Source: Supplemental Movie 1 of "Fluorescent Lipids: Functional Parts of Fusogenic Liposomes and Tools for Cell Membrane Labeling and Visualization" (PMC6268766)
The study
The authors test positively charged liposomes as carriers for fluorescently labelled lipids, adding them to living mammalian cells in culture and following the lipids by fluorescence microscopy.

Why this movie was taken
To record over time what happens when liposomes are given to cells. The cells are cardiac fibroblasts from rat embryos, chosen because they are very flat, grown on fibronectin-coated glass and kept at 37 °C. The liposomes (DOPE/DOTAP/DiR/Bodipy FL-sphingomyelin, 1/1/0.05/0.05 by weight) carry two dyes: Bodipy FL-sphingomyelin, a labelled membrane lipid (green), and DiR, an artificial lipid-like dye (red). Yellow means both signals overlap. The cells have no other label. Single panel, two-colour overlay, laser scanning confocal. A label gives a total duration of 8 min; 213 frames, so roughly 2.3 s per frame if evenly spaced. Scale bar 50 µm. The exact frame of liposome addition is not marked.

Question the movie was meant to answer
After liposomes are added, where and when do the green and red signals appear, do the two behave alike, and does cell shape change?

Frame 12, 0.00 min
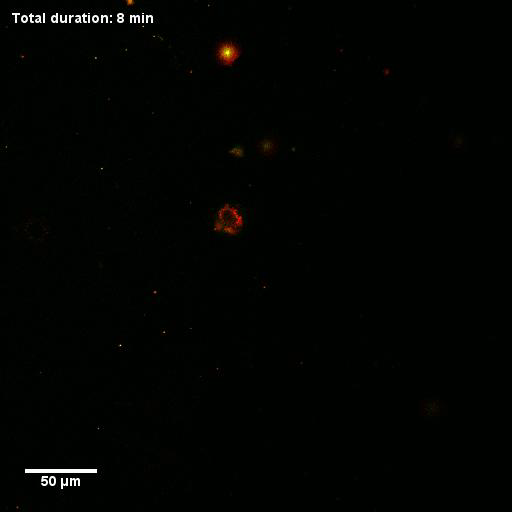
Rat embryonic cardiac fibroblasts lie spread on fibronectin, but they carry no label, so a cell becomes visible only once it has received lipid from the liposomes. Their surface is negatively charged, largely through sialic acids and proteoglycans, and should attract the cationic lipid DOTAP. DOPE, a cone-shaped lipid, favours the strongly curved intermediates of membrane fusion. In other work, adding enough aromatic dye lipid switches DOPE/DOTAP liposomes from endocytosis, which leaves puncta, to fusion with the plasma membrane, which spreads the dye through it [PMC5855568]. Because Bodipy FL-sphingomyelin and DiR arrive together, the experiment can also show whether the cell handles a sphingolipid analogue and an artificial lipid alike.

Liposomes are only now reaching the cells: the field stayed almost dark until about 5 s earlier, apart from a faint pre-existing ring-shaped body, so the addition probably falls just before this moment. Specks carrying both dyes now scatter over the field. One spot that was almost purely DiR 2.4 s ago is already a mixed disc more than 10 µm wide with a DiR fringe, which is probably lipid entering a cell's membrane and spreading; a few fainter hazy patches may be the same. No fibroblast is outlined yet. One body about 20 µm wide bears a ring of DiR-rich granules around a dark centre, perhaps a rounded or dying cell coated with particles, or a large aggregate.

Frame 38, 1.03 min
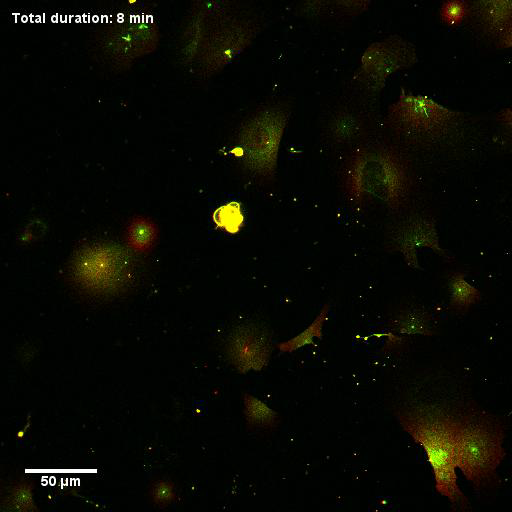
Liposomes are fusing with the fibroblasts one at a time, and the delivered lipids then spread sideways through each plasma membrane. Left of the granule-bearing body, a DiR spot ignites at 0.12 min, is a mixed patch about 20 µm wide by 0.16 min, and keeps widening for half a minute, fast then slower, while its centre dims. Both dyes there spread at an apparent 2 µm²/s or so, normal for membrane lipids and too fast for endocytic transport. A second hit lands in the same patch at 0.80 min, so its final width of roughly 50 µm is not from one liposome. New sites keep igniting in other cells, dozens within this first minute. Spread dye stops at sharp cell edges, so it stays within one continuous membrane.

DiR often forms the outer fringe around a Bodipy FL-sphingomyelin-rich core, most clearly at the newest spots, where DiR widens faster than the sphingolipid. At the large early patch the two spread equally fast and Bodipy FL-sphingomyelin merely lags a few seconds, so later release or early quenching of Bodipy may add to faster DiR diffusion. Lasting puncta and branched, sphingomyelin-rich deposits may be incompletely merged liposomes.

The granule-ringed body swells into bleb-like loops and fills with both dyes, favouring a dying cell. Spread cells show no clear shape change.

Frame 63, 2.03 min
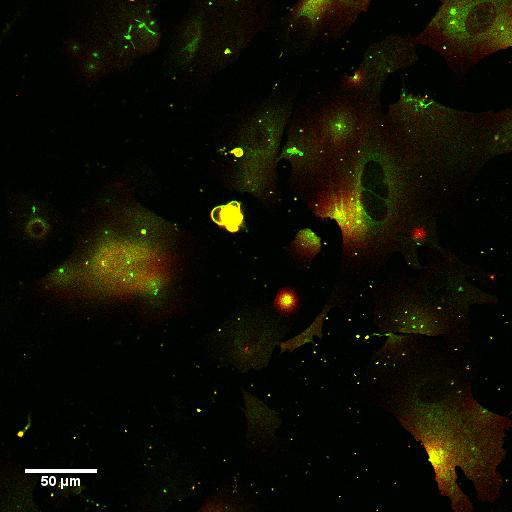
Fusion continues asynchronously, and repeated hits are now filling whole plasma membranes. Left of the bleb-bearing body, two spreading patches meet, further sites ignite around 1.7 min, and their dyes merge into one field with a straight border, so the liposomes probably fed a single large fibroblast. Another fusion at a cell margin spreads only inward, confirming that dye stays within a continuous membrane. Fibroblasts that fused earlier become dimmer and more even as their lipids dilute.

The dyes part in a consistent order: new sites look DiR-rich or mixed, then DiR runs outward while Bodipy FL-sphingomyelin lingers in the core or in branched deposits. This favours faster DiR escape or diffusion and weakens the earlier idea of DiR self-quenching at the centre.

An apparently binucleate fibroblast shows two dark nuclei with a sphingomyelin-rich rim; this could be early internal labelling or simply plasma membrane lying outside the optical section. Spread cells keep their outlines; newly visible edges reflect labelling, not movement.

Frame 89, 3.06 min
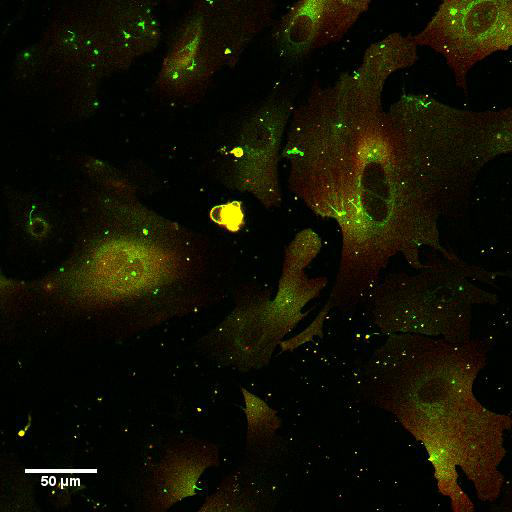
Fusion keeps supplying lipid, and the sphingomyelin analogue is now parting from DiR inside the fibroblasts. The compact site below the bleb-bearing body spread within about 30 s, joining a separately lit lobe and a dim patch into one branched fibroblast. New fusions follow at two cell margins and above the nuclei of the binucleate cell.

One site was almost purely DiR at 2.03 min but mostly Bodipy FL-sphingomyelin only 2.4 s later. Bodipy may start self-quenched and brighten as it dilutes, in addition to any faster DiR spread; if the two dyes are scanned one after the other, part of so brief a lead could also come from scan order.

The branched deposits now look less like unmerged liposomes, because threads sharpen and lengthen beside the binucleate cell's nuclei after fusion there. The threads on the side that took the fusions carry DiR as well as Bodipy FL-sphingomyelin, so they may be tubules of plasma membrane drawn from excess lipid.

Sphingomyelin-rich nuclear rims are clearer in several cells, and in the lower-right fibroblast a net beside the nucleus gains Bodipy contrast nearly threefold within the minute with little DiR. This favours early entry into internal membranes such as nuclear envelope, ER or Golgi; perhaps Bodipy lipid exchanges through the cytosol while DiR cannot. Established outlines still hold.

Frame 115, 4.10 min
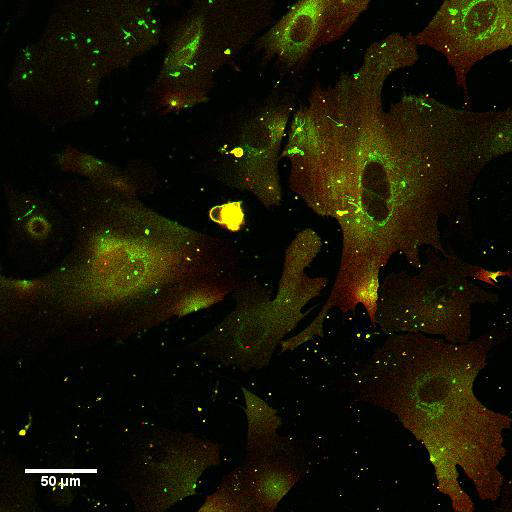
Single fusions keep topping up the fibroblasts, and Bodipy FL-sphingomyelin is moving further from DiR into structures around the nuclei. In the lower-right fibroblast, a sphingomyelin-rich rim and a net beside the nucleus sharpen while DiR stays diffuse, so dye simply lying in the plasma membrane is now less likely. Fusion probably loads the inner leaflet too, from which Bodipy lipid could exchange into ER or Golgi; fast vesicle transport remains possible.

Two fusions on facing margins of the binucleate cell and its neighbour, at 3.22 and 3.94 min, each spread within their own cell, so touching fibroblasts do not share lipid. The first again shows a DiR halo, then a lingering sphingomyelin-rich star.

The threads are dynamic: one beside the nuclei reaches roughly 15 µm by 3.58 min and then shortens, while another straightens and pivots. This supports flexible membrane tubules, though motor pulling is unproven. Newly lit, toothed margins reflect labelling; established outlines persist.

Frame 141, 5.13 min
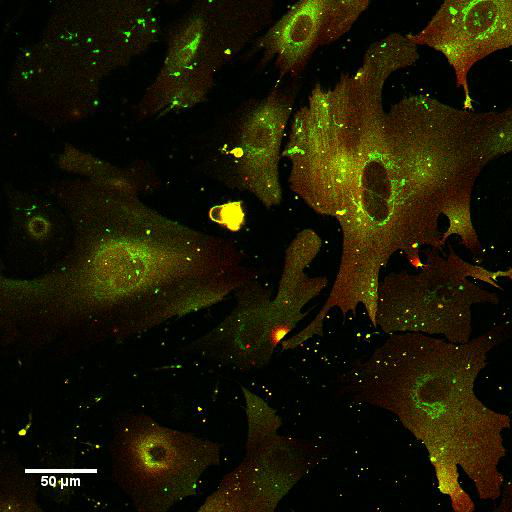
Liposomes are now fusing in quick succession, and each burst follows the same sequence. Beside the binucleate cell's nuclei, a DiR-rich spot at 4.78 min becomes a broad Bodipy FL-sphingomyelin-rich haze within about 20 s, again consistent with faster DiR spread plus Bodipy unquenching. Its neighbour takes at least three hits from 4.26 to 4.62 min, then shows a faint sphingomyelin-rich nuclear rim by 5.13 min.

In the lower-left fibroblast, a fusion at 4.26 min wraps around the nucleus with both dyes. That early mixed ring is probably plasma membrane skirting the raised nuclear region, so nuclear rims alone are weak evidence of internal entry. Stronger evidence comes from the lower-right fibroblast, where a sphingomyelin-rich ribbon sharpens beside the nucleus without matching DiR, suggesting Golgi or ER.

Fine parallel streaks brighten after fusion at the binucleate cell's upper margin, perhaps membrane folds over stress fibres. A newly lit arm beside a gap reveals existing membrane; established outlines hold.

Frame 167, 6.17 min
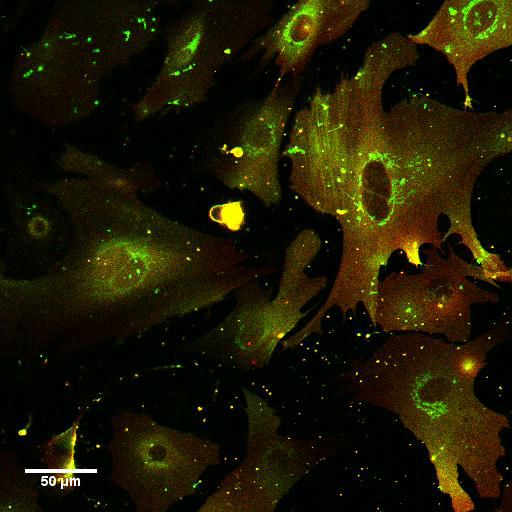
Fusion remains frequent, and how long a fresh patch lasts now seems to depend on cell geometry. On the open margin of the binucleate fibroblast, a hit near 5.75 min fades to a Bodipy FL-sphingomyelin haze within about 12 s. A narrow tooth on the same edge, DiR-rich at 5.13 min, stays bright for over 30 s and then brightens again near 6.0 min, probably with a second fusion; its thin neck offers lipid few ways out. The neighbour takes two hits, each starting mixed or DiR-rich; the first becomes a sphingomyelin-rich centre. A previously unseen fibroblast at the lower left lights up along one edge from 5.33 min.

The sphingomyelin analogue keeps collecting inside cells: the DiR-poor array on the far side of the two nuclei grows by about half in area, and the lower-right cell's ribbon sharpens further, favouring Golgi, ER or mitochondria, though no organelle marker distinguishes them. The mixed perinuclear ring in the lower-left cell disperses to a dim sphingomyelin-rich crescent, which fits mostly plasma-membrane label at first. A straight thread beside the nuclei flashes up at 5.29 min and is gone within seconds, perhaps swinging through focus.

Some margins now begin to move. A narrow lamella beside the branched fibroblast loses about 35 µm², and the toothed upper margin of the binucleate cell about 25 µm², while membrane next to both stays labelled. That is local retraction rather than dilution of dye; its cause is unknown.

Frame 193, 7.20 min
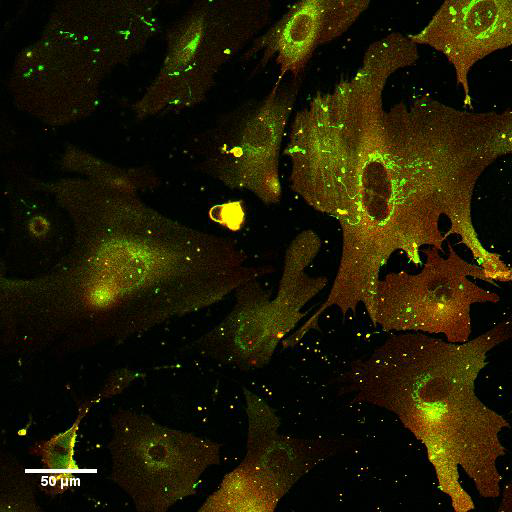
Fusion continues to load the fibroblasts, while Bodipy FL-sphingomyelin is retained in structures that DiR leaves. In the lower-right cell, a hit beside the nucleus is DiR-rich at 7.04 min and a broad sphingomyelin-rich haze about 10 s later. That haze overlies the ribbon, so the final brightening there is not evidence of transport. The ribbon was already sharp and DiR-poor before this hit, still favouring an internal compartment such as Golgi.

The narrow tooth loses nearly 40% of its DiR but only about 15% of its Bodipy FL-sphingomyelin in a minute, leaving its branched deposits more sphingomyelin-rich. Faster DiR diffusion alone would not easily explain such lasting retention; the sphingolipid is probably held in tubules or folds, or DiR is excluded from them. The DiR-poor array beside the two nuclei has stopped growing, as if its loading were nearing a plateau, whereas the curved threads on the opposite side carry both dyes and so look like plasma-membrane tubules.

The bottom fibroblast takes hits near 6.2 and 6.7 min, and its nuclear rim becomes clearer. In the small lower-left cell, label spreads from the edge and reveals a long process, probably pre-existing.

Retraction is now plain at three margins: the narrow lamella beside the branched fibroblast loses about 70 µm² more, and the binucleate cell's upper margin and its edge on the rounded gap each lose about 30 µm². The rest of these cells stays flat and spread.

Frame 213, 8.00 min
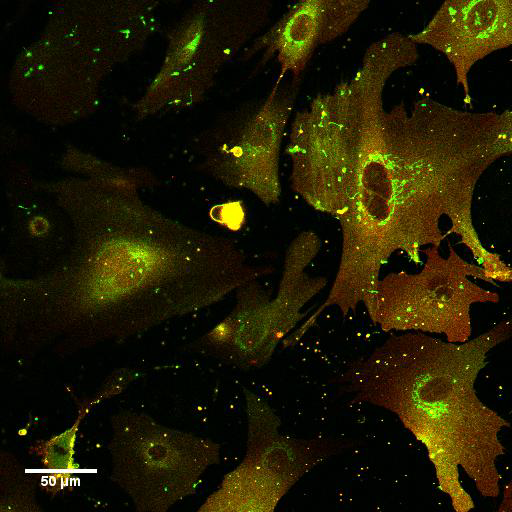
Single fusions keep feeding the fibroblasts to the end, while the two lipids settle into different distributions. In the large fibroblast left of the bleb-bearing body, the older patch beside the nucleus disperses. On the opposite side, a DiR-rich spot at 7.48 min becomes a broad, sphingomyelin-rich haze by 7.60 min, then fades as its lipid dilutes. A new site in the neighbouring branched fibroblast follows the same order: it is almost purely DiR at 7.84 min and mixed 2.4 s later. It then brightens in both dyes until 8.00 min, probably as more liposome material is delivered there.

In the lower-right cell, the overlying haze fades by about half and the DiR-poor ribbon remains netted beside the nucleus. Its persistence supports lipid held in an internal compartment, probably Golgi or ER, though no marker distinguishes them.

Sphingomyelin-rich threads in the upper-left cells stay unstable: one lengthens to roughly 20 µm by 7.60 min, then breaks and shortens, perhaps a tubule retracting or leaving focus.

The local retractions finish: the narrow lamella beside the branched fibroblast is now only thin strands, and the upper and gap-facing margins of the binucleate cell have drawn back by several micrometres. The cells otherwise stay flat and spread. Eight minutes of membrane loading therefore cause no collapse or rounding of spread cells, but their edges do move; ordinary edge turnover, light exposure or lipid load could each be the cause.

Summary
Cationic liposomes, probably drawn to the negatively charged fibroblast surface, merge their lipids with the plasma membrane one at a time. The field is almost dark until about 5 s before 0.00 min; then specks and the first fusion sites appear almost together. By 1.03 min, compact spots have widened within single cells at about the speed of membrane diffusion, which favours membrane merger over endocytosis as the main route, as reported for such dye-containing liposomes in other cells [PMC5855568]. Lipid spread alone cannot distinguish full fusion from hemifusion, in which only the outer leaflets mix. Repeated hits outline most visible cells by 4.10 min and continue to 8.00 min. Dye stops at borders between cells, so touching neighbours do not share it.

Bodipy FL-sphingomyelin and DiR arrive together, then part. DiR leads the spread and stays mostly diffuse, while the sphingomyelin analogue lingers in branched deposits. From 2–3 min it also gathers around nuclei, forming a DiR-poor ribbon in the lower-right fibroblast and a DiR-poor array beside the binucleate cell's nuclei; both grow steadily until about 6 min and then level off. One rounded, blebbing body, probably a dying cell, stays intensely labelled by both.

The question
Where and when is clear: both dyes appear at discrete sites within seconds of the first liposomes, spread over single plasma membranes within tens of seconds, and cover most visible cells by 4.10 min. The addition itself is unmarked, so the exact delay stays uncertain. The dyes do not behave alike: 4.10, 6.17 and 8.00 min show sphingomyelin-rich perinuclear structures without matching DiR. Which organelles these are remains unproven.

Cells stay flat and spread, with no gross shape change, but their edges are not fixed. From just after 5.13 min to about 7.7 min, a narrow lamella beside the branched fibroblast shrinks by about 140 µm² to thin strands, and two margins of the binucleate cell each draw back over about 60 µm². Without untreated cells, the cause is unknown.

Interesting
1. The sphingomyelin analogue accumulates beside nuclei within minutes. It could reach Golgi or ER by vesicles, or after sphingomyelinase converts it to a more mobile Bodipy-ceramide; the binucleate cell's array could even be mitochondria. In neurons, endocytosed Bodipy-sphingomyelin passed through endosome-like spots and was mainly in ER- and Golgi-like regions from 15 min on [PMC3807659], so the faster labelling here may use another route. I am fairly confident of internal label, but not of route or organelle. Test with organelle markers, cooling, endocytosis and sphingomyelinase inhibitors, and lipid analysis.

2. Most new sites look DiR-rich, and the DiR share falls within about 10 s at over 90% of detected brightenings. At 18 well-separated sites, DiR spread at an apparent 1.4 µm²/s and Bodipy FL-sphingomyelin at 0.6 µm²/s, so DiR does seem to move faster. Crowded Bodipy may also be quenched at first, and a lead of one frame could partly reflect scan order. Test with single-dye liposomes, lower Bodipy loading, simultaneous detection and photobleaching recovery.

3. Branched threads lengthen, pivot and break up. Those on the fused side of the binucleate cell's nuclei carry both dyes, as plasma-membrane tubules would; others, as in the upper-left cells, are mostly sphingomyelin and may retain it or exclude DiR. I am moderately sure they are membrane structures. Test with an independent membrane marker, electron microscopy, and actin or microtubule inhibitors.

